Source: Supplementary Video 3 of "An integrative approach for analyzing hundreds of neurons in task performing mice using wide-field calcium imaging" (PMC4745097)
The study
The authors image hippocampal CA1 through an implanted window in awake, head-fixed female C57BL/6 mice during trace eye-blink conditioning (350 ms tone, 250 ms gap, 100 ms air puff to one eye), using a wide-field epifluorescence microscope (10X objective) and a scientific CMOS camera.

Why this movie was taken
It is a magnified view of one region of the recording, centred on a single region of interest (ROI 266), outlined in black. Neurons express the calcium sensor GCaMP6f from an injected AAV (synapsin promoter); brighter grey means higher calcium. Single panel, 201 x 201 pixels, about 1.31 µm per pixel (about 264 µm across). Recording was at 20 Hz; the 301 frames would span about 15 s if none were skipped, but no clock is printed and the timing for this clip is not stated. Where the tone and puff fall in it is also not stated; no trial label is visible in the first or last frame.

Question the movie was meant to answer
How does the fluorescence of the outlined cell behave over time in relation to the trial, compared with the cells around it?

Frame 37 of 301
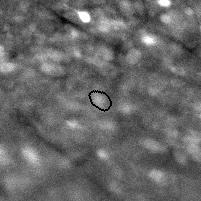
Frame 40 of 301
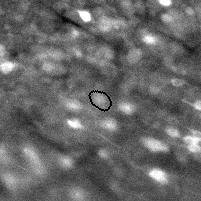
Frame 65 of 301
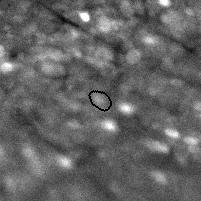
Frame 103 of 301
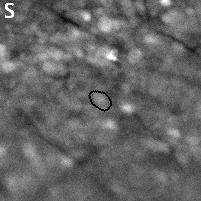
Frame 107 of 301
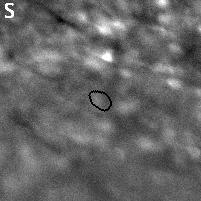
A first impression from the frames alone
Two neighbouring neurons seem to keep the same order across separate network events: the small one early and brief, its partner later and longer. At frame 37 the small soma is already bright while its partner is faint; by 43 the partner is brighter and the small one is fading. At 181 the small one flashes, and by 185 it has faded while the partner is bright. At 283 the small one leads, and by 287 it is dimming while the partner climbs. In the event at 228 both rise together, but the partner was already raised from the event before. A repeated order could mean a stereotyped recruitment sequence within a shared volley. Fixed differences between the cells (burst length, buffering, sensor level, focal depth) acting on simultaneous onsets could give the same appearance. The order is seen; the sequence is inference.

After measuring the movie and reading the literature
Two hippocampal neurons repeatedly brighten in the same order
In seven of seven shared bursts across two trials, one mouse hippocampal neuron reached half brightness before a neighbour, yet in six of seven both began to brighten within one frame of each other, and "brief then long" held in only some bursts.

What cannot be tested comes first. There are no spikes, the video is filtered and 8-bit, and too few cells show isolated transients (1-10) to tell recruitment order from cell kinetics. The pair was chosen by eye in this clip; the independent test is one further trial.

The order itself is real. The small neuron (S) reaches half of its own peak before the larger one (L) in seven of seven shared volleys: four here, by 1.4-4.5 frames, and three in Video 1, by 0.5-3.0 frames. Video 1 is another trial of the same field. Event 228, which looked simultaneous by eye, follows the same order.

The start is much closer. With increments that are insensitive to residual decay, both cells begin in the same frame in six of seven events at 2.5 SD. At a stricter 4 SD they share the frame in three, L is one frame later in three and three frames later in one; L is never first.

The second half of the description, S brief and L longer, is not a rule. S's rise is narrower in four of seven events. L outlasts S in the fall in three of six measurable events and S outlasts L in the other three. L's pixels clip at its peaks, so these times are less secure.

The pair is not unique. In the patch without S and L, half-rise rank is conserved within and across trials (mean rho 0.48 and 0.50; shuffle limits 0.29 and 0.23), though only 7 of 17 event pairs are individually significant and two are negative. S is always among the earliest 18% of responders; L's rank wanders.

My preferred reading, about 60%, is a shared volley starting both cells nearly together, with half-rise order set mostly by how long each cell keeps rising. Results against it: the three-frame delay in Video 1 event 198, and an onset rank across the field that survives removal of rise duration and amplitude in two of three event pairs (partial 0.35 and 0.36; the third 0.14). True recruitment order therefore keeps about 25%. A fixed sensor filter alone fits poorly, because both cells change rise width between events.

The source paper plots cell-specific rise speeds after the tone (Fig. 4D,E) and unmarked co-deflections (Fig. 3A). None of its figures or supplements shows order in spontaneous events. Sequential structure in CA1 population bursts is known from spikes. Scope: one mouse, one field, two 15 s trials.

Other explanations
(1) Stereotyped recruitment, S truly first: about 25%. For: 7/7 half-rise order; never reversed at onset; three-frame delay in Video 1 ev198; residual onset rank across cells in 2 of 3 event pairs. Against: same start frame in 6/7 at 2.5 SD and 3/7 at 4 SD; half-rise lag varies 0.5-4.5 frames; L's rank among responders wanders from 28th to 80th percentile (S stays in 0-18th, 7 of 7); L is larger and dimmer-starting relative to its peak, so threshold effects favour S.

(2) Fixed sensor, buffering or depth filter as sole cause: about 12%. For: rise duration conserved. Against: L's rise is 4-6 frames wide in Video 1 and 9-11 in three Video 3 events; S's also varies. Isolated transients, the direct test, were too few.

(3) Display, clipping, neuropil or motion artefact: about 3%. For: clipping of L, log-domain high-pass filtering, neuropil jumps at onset, soma-shaped signal weak in the first frame for L in ev228, ev280 and Video 1 ev235. Against: order survives local-plane fit on unclipped pixels; little motion in Video 3.

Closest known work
Nearest: PMC4745097 itself (opened): same movies and cell-specific rise speed after the tone. Left as new: S before L at half-rise in 7 of 7 spontaneous shared events, and a partly conserved half-rise rank between such events.

- PMC3964823 Modi 2014 (passages opened): CA1 sequences in trace eyeblink, 11-16 Hz; stimulus sequences not detectable in spontaneous activity. Tests replay of stimulus order, not rank between spontaneous volleys.
- PMC6013258 (passages opened): sequential structure within CA1 population bursts, from spikes in 20 ms bins. Same kind of idea at a faster timescale.
- PMC6510340 (passages opened): repeatable order of entry into up states, monkey motor cortex.
- PMC10641898 (passages opened): CA1 wide-field style imaging; calcium rise phase used as burst measure, mean rise 1.4-1.6 s. No order analysis.
- PMC8064758 (passages opened): response latency after tone in CA1.
- PMC8060029 (passages opened): GCaMP6 against known spikes; single-spike amplitudes vary beyond shot noise.
Ten searches, open-access titles and abstracts only, so absence is weak evidence.

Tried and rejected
- Ring-subtracted core means: clipped for L; replaced by footprint fit.
- 4 SD level crossing on the raw trace is biased where L is still decaying (ev228, ev280); increments used instead.
- Soma-shape test at onset: L soma-shaped in the same frame as S in 3 of 7, one frame later in 3, three later in 1; also biased late where L was decaying.
- Isolated or tone-evoked transients as a kinetics test: 1-10 cells, inconclusive.
- Earlier claim that most of the rank order is explained by rise duration: too strong. Half-rise partial after rise and amplitude 0.23 (p 0.056), 0.48 (p<0.001), 0.15 (p 0.15); onset partial survives in 2 of 3.
- Uniqueness of the pair: 9 of 41 cell pairs are unanimous in half-rise over >=5 events, shuffle mean 2.1, 97.5% limit 6. S and L are not unique.
- A check failed on syntax; a check stopped after its main tables; lags redone in a check.

